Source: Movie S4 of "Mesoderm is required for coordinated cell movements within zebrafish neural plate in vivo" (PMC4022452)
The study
The authors use live confocal imaging of zebrafish embryos to ask whether the mesoderm lying under the neural plate has a role in neural cell movements and in shaping the neural tube. They compare wild-type embryos with maternal-zygotic one-eyed pinhead (MZoep) mutants, which lack Nodal signalling and head mesoderm.

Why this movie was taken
It compares the two genotypes at hindbrain level from 12 hours post fertilization (hpf) onwards. Left panel: wild type (WT). Right panel: MZoep. Each is a single confocal plane, apparently a transverse view (the caption does not state the orientation). Green is membrane-GFP, outlining cells; red is a nuclear label (probably H2B-RFP, from the methods). Arrows mark the position of the midline. OV, labelled at the end, is the otic vesicle, used as a landmark for the hindbrain. Frames are 5 min apart, 100 frames, about 8.3 h (12 to 20 hpf). No scale bar or printed clock.

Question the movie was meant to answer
How do the cells and overall shape of the hindbrain neural tissue change over this period in each genotype, and do the two differ?

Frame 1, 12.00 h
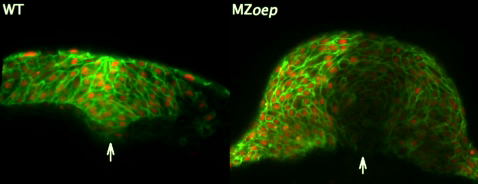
The hindbrain neural plate is an epithelium-like sheet that must narrow and fold inward to make the neural tube. In zebrafish, neural cells are known to converge on the midline, elongate and sink inward, turning the plate into a solid keel and then a rod, in which a lumen opens later. Mesoderm normally lies beneath. Oep is a Nodal co-receptor, so MZoep embryos lack Nodal signalling and head mesoderm; the comparison asks whether neural cells can still move and shape the tissue in order. Nodal loss has other effects too, so a difference alone would not prove that mesoderm is responsible.

At 12 hpf the wild-type plate is already forming a keel: elongated cells, outlined by membrane-GFP, fan out from a focus at the dorsal midline, and the tissue bulges downward beneath it. Flat nuclei on the surface probably belong to the covering enveloping layer.

The mutant tissue instead forms a tall, arched mound without a clear midline focus. Its superficial cells stretch along the curve, while many deeper ones are rounded, suggesting less coordinated orientation. The core still contains faint cell outlines, so its dimness probably reflects poor signal at depth rather than a lumen.

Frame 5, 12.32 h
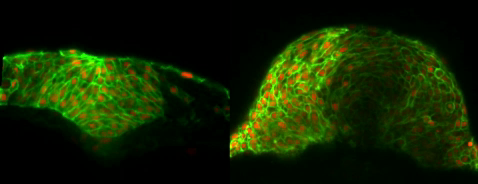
The wild-type plate is converging and deepening into a keel. Over about 20 minutes tissue on both sides draws toward the midline, fastest on the side where brightly labelled cells give way to fainter ones: there it shifts by roughly one and a half nuclear diameters. The fainter cells move medially in step and some are already elongated, so at least part of this neighbouring population is probably weakly labelled neural plate, and the sharp edge is partly a label boundary. The narrow bulge beneath becomes a broad wedge with a sharper basal outline, and its long, slanted cells fan from the dorsal midline toward that surface. This fits coordinated inward movement: cells arriving from the side push into the depth as the plate narrows. Faint material persists below the wedge and is probably underlying mesoderm, so part of the earlier bulge may not have been neural.

The mutant mound barely changes shape and gains no comparable keel. Its cells scarcely shift over this interval; many remain rounded, and those over the core lie in arcs parallel to the surface instead of pointing into a midline wedge. The deficit is therefore visible from the start as missing convergence, not just as a different tissue shape.

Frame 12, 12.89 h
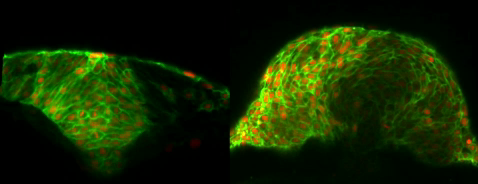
The wild-type hindbrain is turning from a broad wedge into a deeper, narrower keel. Long cells run steeply from the dorsal midline toward a slanting basal surface, so convergence is being converted into depth. On one side the strongly labelled cells border a darker zone, but this is not an empty gap: faint, elongated cells with nuclei lie in it, slant like their neighbours and move toward the midline with them, so it is probably weakly labelled neural tissue still converging. Divisions continue meanwhile: a rounded cell with a condensed chromosome plate appears lateral to the midline at 12.40 h and another close to it at 12.73 h, so proliferation does not halt the movement.

Below the keel's basal outline the ventral bulge now shows clear nuclei and a rounded shape, which fits axial mesoderm, perhaps notochord, better than neural tissue.

The mutant starts to move, but in one direction. Cells near the crest shift by more than a nuclear diameter from one flank toward the other, while the opposite flank does not advance to meet them. Cells elongate along arcs around the core and still form no midline wedge. This suggests that motility is present but not organised as two halves converging on a shared midline.

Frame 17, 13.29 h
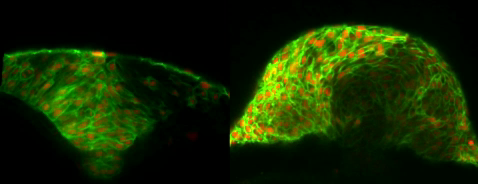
The wild-type hindbrain keeps its keel shape while the tissue beneath it becomes more distinct. The ventral bulge is now a compact, rounded cord of nucleated cells, divided from the keel by a bright membrane boundary; it is probably axial mesoderm, perhaps notochord. Above it, long cells still slant from the dorsal midline toward the basal surface, and the basal outline on one side smooths into a continuous slope. Convergence continues from both sides, faster among the weakly labelled cells, but the keel deepens little here, so this phase looks more like internal rearrangement than rapid sinking.

In the mutant, the one-way stream strengthens. Densely packed cells near the crest travel along the arc by two to three nuclear diameters in about 25 minutes and pass over the marked midline onto the other side of the dim core. The core moves much less and the far flank hardly at all, so rotation of the whole embryo is a poor explanation, although movement through the focal plane could add to the shift. The cells lengthen parallel to the surface, with little sign of turning inward. Without opposing movement from the other half, cells overshoot the midline instead of stopping there. No cord like the wild type's is visible beneath.

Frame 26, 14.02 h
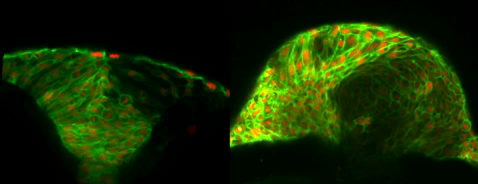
The wild-type keel is organising around its midline. A membrane-GFP seam now runs down from the dorsal midline, flanked by long slanting cells: strongly labelled ones on one side, and on the other a group of weakly labelled ones that have converged to meet them. In the deepest part, cells lie nearly across the midline and the basal sides become steep and rounded, as expected when cells from both halves meet and interdigitate, although crossing itself is not resolved. The cord beneath moves deeper, partly out of view, as if the deepening keel displaces it, though drift could contribute. A rounded cell beside the midline shows a condensed nuclear bar at 14.02 h, probably a metaphase plate.

In the mutant, the crest stream continues past the midline while the far flank stays almost still. Behind it, cells on the trailing upper flank turn and elongate into columns roughly perpendicular to the surface, mostly after 13.6 h, above a sharpening border with compact, rounded cells. These cells can therefore polarise locally. Over the core, neighbours still run parallel to the surface, and no single midline unites the two orientations, suggesting delayed or poorly coordinated internalisation.

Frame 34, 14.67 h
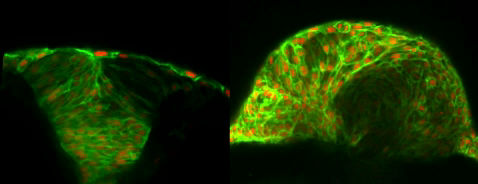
The wild-type keel keeps narrowing and steepening as its halves are drawn together. One basal flank, curved at 14.02 h, is nearly straight by 14.67 h, and long cells still slant down from the dorsal midline seam. Deep cells lie across the midline, consistent with continuing interdigitation. The metaphase cell beside the midline separates its chromosomes by 14.10 h, confirming that division.

In the mutant, the one-way stream along the crest stops, and the core begins to sink away from the surface. At the same time the two cell populations begin to join into a fan. Flank columns and cells from the band over the core tilt toward a common deep region beside the core, and the band loses its strictly parallel alignment. From 14.26 h a membrane-rich border separates this fan from compact lateral cells, perhaps a tissue boundary. Internalisation may therefore be starting late and off-centre, although drift of the plane could contribute. Several cells divide near the crest around 14.4–14.7 h, with varied orientations: one separates its chromosomes along the surface, another perpendicular to it. Rounding for division may help loosen the band, but could simply coincide.

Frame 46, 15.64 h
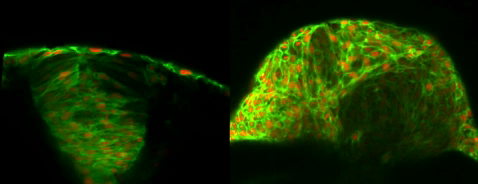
The wild-type keel is becoming a compact, rod-like mass of cells spanning the midline. Its flanks steepen, and the zone of cells lying nearly across the midline extends upward while the slanting dorsal fan shrinks. By 15.64 h the dorsal seam is less distinct. This is the order expected if cells from the two halves interdigitate from deep to superficial, although the frames do not show individual cells crossing.

The mutant is now building its own axis of inward-directed cells. A broad, dim patch beneath the crest narrows and lengthens, mainly after 15.3 h, into a column of thin cells running from near the surface to the deep convergence point. Flank cells steepen alongside it. This strengthens the case for delayed, off-centre internalisation, though drift of the plane could exaggerate it. Across the column, cells remain irregularly packed, with arcs persisting along the core, so the two sides are still unequal. Large rounded cells at the deep focus from 14.99 h are possibly preparing to divide.

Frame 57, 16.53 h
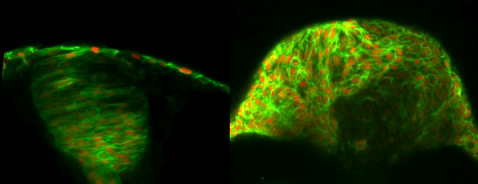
The wild-type keel is consolidating into a neural rod. The dorsal fan and its membrane-GFP seam have almost gone by 16.04 h, and cells now lie nearly across the midline through most of the depth, with only a slight slant near the top. This fits interdigitation completing from deep to superficial, although near the top strongly and weakly labelled halves still meet at a step close to the centre, so mixing is not evident there. Divisions now separate across the rod: two small rounded daughters lie side by side near the midline at 15.80 h, and a deep cell with a metaphase plate at 16.04 h parts its chromosomes crosswise by 16.12 h.

In the mutant, movement becomes convergent. Cells on the two sides of the crest now shift toward each other and the core keeps sinking. Thin cells fill the dim column, and by 16.53 h cells radiate from a membrane-rich point at the crest, close to the marked midline. This resembles the wild-type fan at 12 h, so convergence appears delayed rather than absent, though its deep part is lopsided. A deep cell holds a metaphase plate at 15.80 h; a flank cell separates its chromosomes along the inward axis at 16.04 h. Compact lateral cells form a rounded rosette, nuclei outside and membrane at its centre, probably the otic placode.

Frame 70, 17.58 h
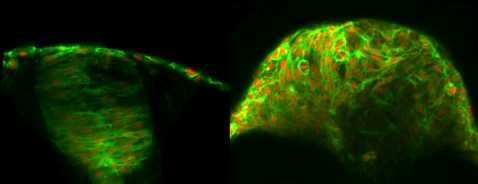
The wild-type rod holds its form and continues dividing. Its flanks approach vertical, and cells span most of its width in the deeper part. Several round up, one deep at 16.69 h and others higher at 16.85 h; one near the midline in the upper rod shows a metaphase plate at 17.25 h. In the zebrafish rod, midline divisions are known to place daughters on opposite sides [PMC2791883], which would fit here, but these daughters are not resolved. Deep cells tilt toward a membrane-rich ventral focus, possibly the future floor plate.

The mutant deepens without narrowing into a rod: crest and core cells sink while the surface stays in place, and the core becomes a broad ventral wedge. Inside the core a thin, straight membrane-GFP line appears by about 16.9 h and lengthens to about twice its first length by 17.41 h, lying crosswise to the midline plane. It is possibly an early seam of apical surfaces in the wrong orientation. Flank cells align as parallel columns, and two reach metaphase at 17.41 and 17.58 h with plates across the columns, so daughters would separate from superficial to deep. Hindbrain cells normally divide that way while still in the plate [PMC2791883], which fits delay. The lateral rosette fades after 17.01 h, more likely leaving the focal plane than dispersing.

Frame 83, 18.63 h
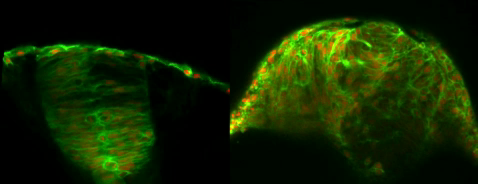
The wild-type rod is organising a midline. From about 17.9 h, membrane-GFP accumulates along the centre of its deeper half, where rounded cells are stacked by 18.63 h; one, at 18.46 h, holds condensed chromatin. Long cells beside them align more regularly on either side. This suggests that cells are acquiring mirror-image polarity, with mitosis gathering where apical surfaces will meet. No lumen is visible. The upper rod is dimmest in only one half, where weakly labelled cells converged earlier, so this reflects label rather than missing tissue.

The mutant keeps sinking at its midline without narrowing into a rod. The straight crosswise line in the core persists until about 18.46 h and then gives way to curved strands enclosing a rounded patch, so a single plane in the core is not maintained. Arcs over the core loosen into irregular cells, while a membrane-rich strand extends inward from the crest and cells from both sides of the crest close on it. The surface layer lifts off the crest from 18.3 h, and a long membrane border sharpens on the far flank, so tissue boundaries are emerging. On the near flank, columns gather around a superficial focus, with a thin dark line between them and the crest fan by 18.63 h. Several separate centres of order thus coexist.

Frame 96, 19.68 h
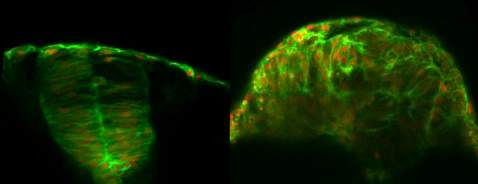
The wild-type rod completes a midline that divides it into two mirror-image halves. A rounded midline cell shows how: at 18.87 h its chromosome plate lies along the midline, and by 18.95–19.03 h its chromosomes have moved apart to opposite sides, as in the known midline-crossing division [PMC2791883]. Membrane-GFP, patchy between rounded cells at 18.63 h, resolves by 19.35 h into a thin seam running from the ventral focus into the upper rod. Long cells now meet it from both sides, and most rounded cells are gone. This fits alignment of apical surfaces, the usual prelude to lumen opening, though no cavity is visible. One rounded cell sits at the upper seam by 19.52 h, so division probably continues.

The mutant forms no comparable straight midline seam. Near the crest, cells assemble into a rounded structure: nuclei radiate around a membrane-rich bar that shortens and curves, and a dark space is clear beneath it by 19.35 h. Lying at the crest, far from the lateral rosette that was probably otic, it is more likely neural, perhaps a local apical surface with a small cavity, although no apical marker is shown. In the core, short branching membrane strands replace the earlier straight line. Polarity may thus be arising at several sites instead of one.

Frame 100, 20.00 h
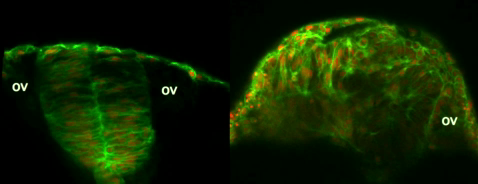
The wild-type rod holds its mirror-image architecture: the membrane-GFP seam stays continuous from the ventral focus into the upper rod, with long cells meeting it from both sides. The rounded cell at its upper end is gone by 19.84 h, having divided or left the plane. No lumen has opened by 20 h. The otic labels beside the rod confirm hindbrain level.

The mutant's otic vesicle is labelled far laterally, beyond the long membrane border. Its distance from the midline and its depth nearly match those of the rosette seen on the other flank around 16.5 h, which supports an otic identity for that rosette and leaves the crest fan and columns as neural. The crest's membrane-rich bar breaks up by 19.92 h, although the dark space remains. The columns stay elongated but split among several foci, and the tissue is a broad mound with a ventral wedge and no single straight midline. Mutant cells can thus elongate, divide, sink and order themselves locally, but apparently fail to coordinate into a narrow, symmetric rod. Whether missing mesoderm or another effect of Nodal loss is responsible cannot be decided here.

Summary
Hindbrain neural cells build a tube by converging on the midline, elongating and moving inward, then arranging themselves as two mirror-image halves. In the wild type, both sides converge from the start. Cells fan out from a dorsal focus at 12.00 h, and the plate becomes a triangular keel by 13.29 h, above a cord that is probably axial mesoderm. By 15.64 h most deep cells lie across the midline, and by about 16.5–17.6 h the tissue is a steep-sided rod. Cells divide throughout, some across the rod (16.12, 18.95 h). From about 17.9 h membrane-GFP gathers centrally, and by 19.35 h a continuous seam separates two halves. No lumen is visible by 20.00 h.

The mutant tissue stays a broad mound. Its cells hardly move at first, then stream along the crest in one direction and past the midline (about 12.4–14.0 h). The stream stops by 14.67 h. An inward fan forms beside the core, and by 15.6–16.5 h the two sides of the crest move toward each other while the core sinks into a ventral wedge. A straight crosswise membrane line occupies the core from about 16.9 to 18.5 h and then breaks up. Columns form around several foci, and no narrow rod or single midline seam forms by 20.00 h.

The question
The movie answers the descriptive question clearly for overall shape and partly for cell behaviour. The genotypes differ: wild-type tissue narrows and deepens in order (12.00, 13.29, 15.64 h) and gains a single midline (20.00 h), whereas mutant tissue stays wide, moves first in one direction (13.29 h), converges late (16.53 h) and ends with scattered foci (20.00 h). Mutant cells are therefore not immobile; their two halves lack coordination. Tissue movement was measured, but individual paths were not followed over long periods. The mutant core and part of one wild-type side are faintly seen, and movement through the focal plane or an oblique plane could exaggerate asymmetry. One embryo of each genotype is shown, and the movie cannot separate loss of mesoderm from other effects of Nodal loss.

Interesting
1. Mutant cells form columns and membrane-rich lines at several sites, including a crosswise line in the core (17.58 h). Elsewhere, neural cells moved out of place polarise on time [PMC3623869], so polarity may not need one shared midline, which convergence may normally position. Fairly sure of the structures, unsure that they are apical. Test: stain Pard3, ZO-1 and laminin, and transplant wild-type mesoderm into mutants.

2. Wild-type order spreads from deep to superficial: crosswise cells first (14.02–16.53 h), then the seam (17.9–19.35 h). Ventral tissue might start or guide it. Fairly sure of the sequence, unsure of the cause, since one upper half is weakly labelled. Test: track mosaically labelled cells in 3D with Pard3-GFP, and ablate the cord or ventral cells.

3. Mutant divisions occur near the crest, deep and on the flank, some along the superficial-to-deep axis (16.04, 17.41, 17.58 h). In planar cell polarity mutants, misplaced mirror-symmetric divisions organise ectopic apical surfaces [PMC2791883]; the same might help create extra foci here, or the divisions may simply reflect disordered tissue. Sure of the divisions, unsure of any role. Test: map their positions and axes in 3D, then block division in mutants and see whether the foci merge.

